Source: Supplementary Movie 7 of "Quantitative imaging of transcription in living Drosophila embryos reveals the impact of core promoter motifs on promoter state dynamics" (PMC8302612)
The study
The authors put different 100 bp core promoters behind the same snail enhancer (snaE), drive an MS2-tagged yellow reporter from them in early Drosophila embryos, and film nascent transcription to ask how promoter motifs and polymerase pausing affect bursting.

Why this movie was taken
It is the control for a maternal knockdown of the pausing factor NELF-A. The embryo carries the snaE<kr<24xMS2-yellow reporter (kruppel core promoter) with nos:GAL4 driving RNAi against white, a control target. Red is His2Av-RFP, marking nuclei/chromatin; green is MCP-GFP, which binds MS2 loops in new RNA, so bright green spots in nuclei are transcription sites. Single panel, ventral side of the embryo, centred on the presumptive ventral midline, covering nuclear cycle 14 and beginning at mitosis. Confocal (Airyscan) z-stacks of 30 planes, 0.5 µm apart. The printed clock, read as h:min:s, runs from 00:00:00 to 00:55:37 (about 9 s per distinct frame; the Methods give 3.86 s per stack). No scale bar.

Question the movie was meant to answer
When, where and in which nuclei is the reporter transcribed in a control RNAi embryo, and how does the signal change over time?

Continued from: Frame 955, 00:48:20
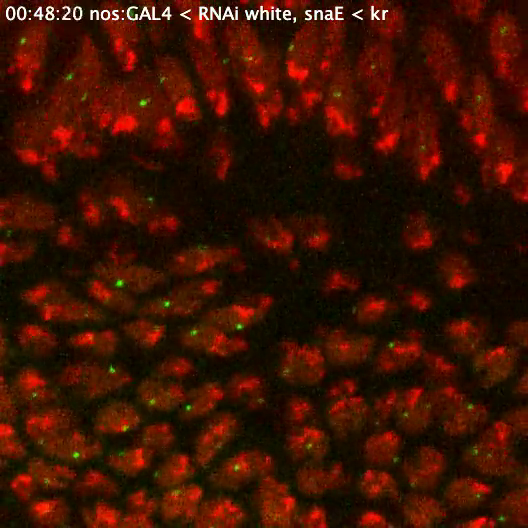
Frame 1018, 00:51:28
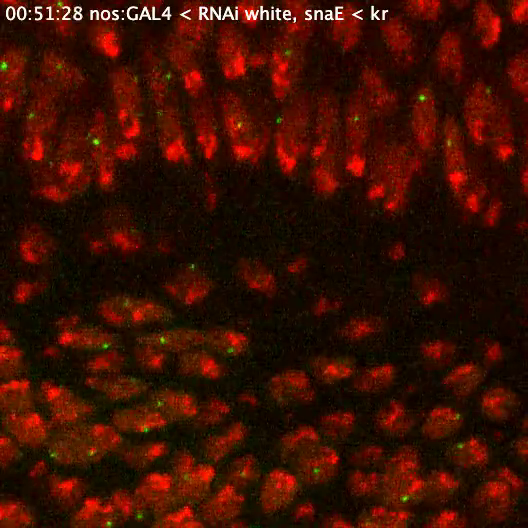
The ventral furrow is still drawing in its flank, while the opposite margin is displaced and thinned. The elongated nuclei advance steadily with dense His2Av-RFP tips leading, and nuclei across the band shift the same way, about half as far. The nucleus-poor zone therefore moves as well as widens. The shift fades with distance, and the farthest nuclei still hardly move, so the tissue between them and the band is being compressed. On that side some nuclei lie flatter and more parallel to the band, consistent with compression across the fold.

One nucleus at the zone's edge stretches into a curved tail by 49:57, then thins to a faint sliver, as if squeezed while its cell is drawn inward.

Transcription persists in the flank: one nucleus gains a clear MCP-GFP spot by about 50:58, although it is weaker by 51:28. Spots on the opposite side become fewer and dimmer, and across the patch clear spots fall by nearly a third, from falling initiation or from depth. Several nuclei entering behind the flank lack spots and may come from outside the snail enhancer's active domain.

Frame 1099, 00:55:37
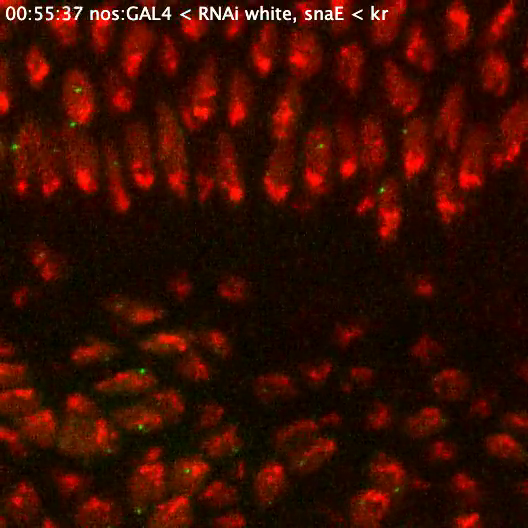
The embryo keeps folding as the movie ends, and the ventral furrow still draws mainly on one flank. Its elongated nuclei advance a little further and settle into an orderly row, dense His2Av-RFP tips leading, as expected if their cells tilt together toward the fold. The opposite margin has almost stopped shifting but keeps thinning: one nucleus inside the zone fades away by about 54:55, and others near it shrink or vanish, probably carried below the imaged depth.

Reporter output is declining overall, though unevenly, with clear MCP-GFP spots down by about another third. One strong flank spot fades by about 53:36; another brightens by 52:11, then is lost by 55:37. Across the fold, a flattened nucleus brightens its spot by 52:11 and still holds it at the end, so some promoters keep firing during folding. The diffuse MCP-GFP signal has itself fallen by more than a third since 46:12, so depth and bleaching probably share in the losses with falling initiation. Most nuclei farther behind the flank show no spot, supporting the suggestion that they come from outside the snail enhancer's active domain.

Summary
The embryo's syncytial nuclei share cytoplasm, so mitosis into cycle 14 crossed the patch as a wave: chromosomes separated from 00:00 to about 02:40, and decondensation followed in the same order, nearly complete by 04:03. Mitotic chromosomes showed no MCP-GFP spots. The snail enhancer, known to be activated by Dorsal and Twist, then restarted the reporter locus by locus: the first clear spot appeared at about 04:33, about half of the nuclei were active by 12:27, two-thirds by 17:19 and well over four-fifths by 24:31. Output then stayed roughly level to about 34:39 while single loci rose and fell over minutes, probably as groups of polymerases entered and cleared the gene. Meanwhile, His2Av-RFP gathered into dense patches and nuclei became angular and crowded. From about 37 to 38 minutes nuclei began converging on one sector, where spots fell first. From about 42:15 nuclei there shrank and vanished as the ventral furrow probably formed; flanking nuclei tilted toward it, and the remaining spots declined unevenly through 55:37.

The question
Partly answered. Timing is clear: spots are absent at 00:00 and 02:38, begin at about 04:33, spread by 17:19, peak at about 24 to 30 minutes, persist at 34:39 and are sparse at 55:37. Active nuclei occupy the whole patch before folding, interspersed with silent ones. The first-dividing region leads only until about 07:00; over all nuclei, onset does not follow division order. During folding, flank and opposite-margin nuclei retain some spots, while most nuclei behind the flank have none, perhaps marking the edge of the enhancer's domain. Early losses exceed the small fall in diffuse MCP-GFP, so initiation probably drops; after 46:12 that diffuse signal falls by more than a third, so the late decline mixes reduced initiation, depth and bleaching. Burst rates need tracked intensities in three dimensions. One control embryo, without the NELF-A knockdown, cannot show what pausing contributes.

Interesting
1. Sister nuclei drew together from about 03:14 to 05:28, to little more than half their distance, then spaced out by 12:27. Eight pairs traced to a shared plate all did this, so I am confident of the movement, less of the cause. Spindle relaxation followed by cytoskeletal repulsion could explain it; labelled microtubules and actin, plus acute disruption of either, would test it.

2. Sisters rarely started together. Of seven traced pairs, six began at least two minutes apart (for example 08:55 versus 11:20), about as different as unrelated nuclei. Promoter activation may be set independently in each nucleus. Confidence is moderate, because pairs are few; tracking many more, in several embryos, would separate inherited from chance differences.

3. Active loci often sat at or beyond the dense chromatin's edge (17:19, 34:39), and behind the leading dense tips during folding. The reporter may occupy open nucleoplasm away from heterochromatin, which is known to lie apically at this stage (PMC8116211). The pattern is moderately secure, but projection limits it. Three-dimensional imaging with an envelope marker and DNA label would show whether silent loci sit there too, and whether position precedes activation.

